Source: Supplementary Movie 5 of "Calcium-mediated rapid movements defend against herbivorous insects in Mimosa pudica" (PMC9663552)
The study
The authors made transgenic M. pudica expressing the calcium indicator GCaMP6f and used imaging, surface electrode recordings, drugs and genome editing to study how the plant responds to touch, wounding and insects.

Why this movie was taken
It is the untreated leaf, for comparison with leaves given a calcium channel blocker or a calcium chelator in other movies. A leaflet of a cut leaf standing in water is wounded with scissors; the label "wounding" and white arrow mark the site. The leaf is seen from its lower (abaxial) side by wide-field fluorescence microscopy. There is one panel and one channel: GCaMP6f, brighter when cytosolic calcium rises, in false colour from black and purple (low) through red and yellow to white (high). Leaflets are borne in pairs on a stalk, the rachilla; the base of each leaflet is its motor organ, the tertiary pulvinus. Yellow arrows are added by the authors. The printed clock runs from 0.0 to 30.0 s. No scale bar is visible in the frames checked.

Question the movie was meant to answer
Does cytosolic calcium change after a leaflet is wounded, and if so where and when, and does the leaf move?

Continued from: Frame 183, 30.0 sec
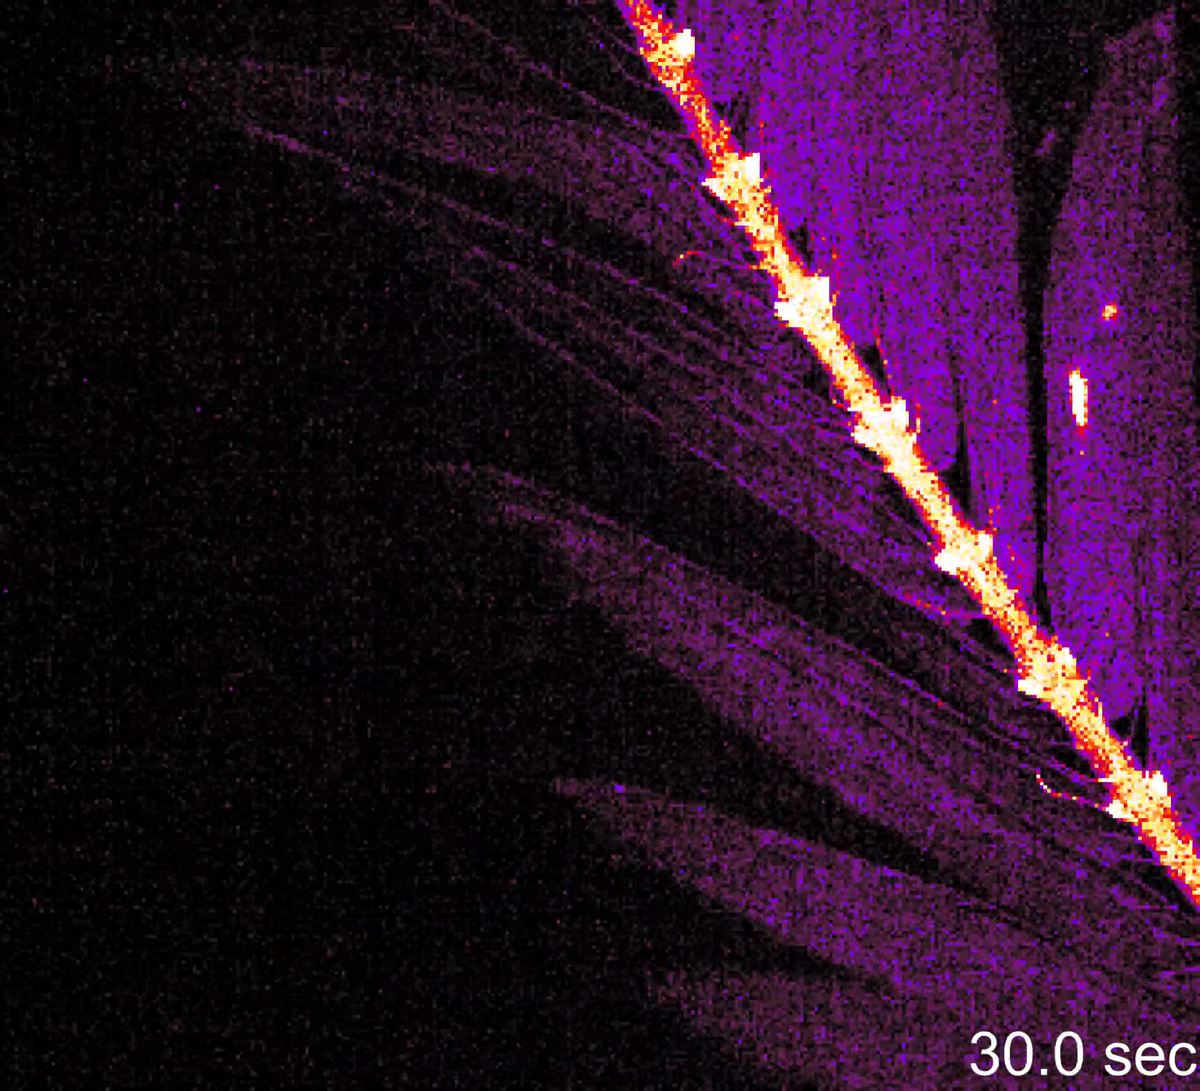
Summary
Mimosa turns local injury into leaf-wide movement by relaying a signal from blade to motor organs. Calcium rises beside the cut from about 4.8 s (GCaMP6f) and spreads slowly until about 11–12 s. It then follows one vein, covering about three quarters of the route by 19.6 s and reaching the leaflet base by 21.5 s. The wounded leaflet's pulvinus rises at about 21.8 s and its blade is moving by 21.9 s. Calcium crosses to the opposite side of the pair by about 22.8 s, and an opposite leaflet moves slightly from about 22.4 s. The wave splits both ways along the rachilla, passing about one pulvinus per second. Leaflets fold in turn from about 23.6 s, baseward ones fast and some tipward ones more gradually or partly hidden. Both fronts leave view by 26.6 s, but folding continues to 30.0 s. By then parts of the rachilla have faded nearly to baseline, while most visible pulvini keep much of their rise.

From other work, calcium may open anion channels in motor cells; ions and water leave, turgor falls and the leaflet bends (PMC7284940). Regenerative relay by vascular cells probably sustains the wave, though neither voltage nor turgor was recorded here.

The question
Yes: cytosolic calcium rises after wounding, and the leaf moves. This movie answers where and when clearly, within its view. Compared with 0.0 s, the rise is at the wound by 8.3 s, along one vein at 19.6 s, and in the rachilla and successive pulvini at 25.3 s, while leaflets fold; folding is extensive by 30.0 s. Calcium precedes bending in the first three leaflets baseward of the wounded one (23.4–25.9 s), but the order is unresolved in the wounded leaflet and its nearest tipward neighbour, and cannot be judged where pulvini lie out of view. Whether calcium is required is not answered; that needs the blocker and chelator movies. This is one leaf.

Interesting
1. The signal stays near the cut for about 6–8 s, then runs along one vein, and about twice as fast in the rachilla. Entry into a vein may be the slow, limiting step. The sequence is fairly certain, the explanation is not. Cutting across a main vein or only between veins, with paired electrodes, would test it.

2. Rachilla fronts move tipward and baseward at nearly equal speeds. This argues against carriage by one-way sap flow and fits self-renewing excitation, but does not prove it: in Arabidopsis, a dye carried by bulk flow from a wound and the calcium wave both travel in either direction (PMC9586480). Confidence in the symmetry is high, in the cause low. Altering transpiration, or adding a dye at the cut, while imaging calcium and voltage would help.

3. The wave enters the rachilla from a blade, yet no comparable wave runs outward into unwounded blades. Junctions may favour inward travel, or outward signals may be too weak to see in dim, tilting blades. Confidence is low to moderate. Stimulating the rachilla electrically while imaging leaflets held flat would distinguish these.

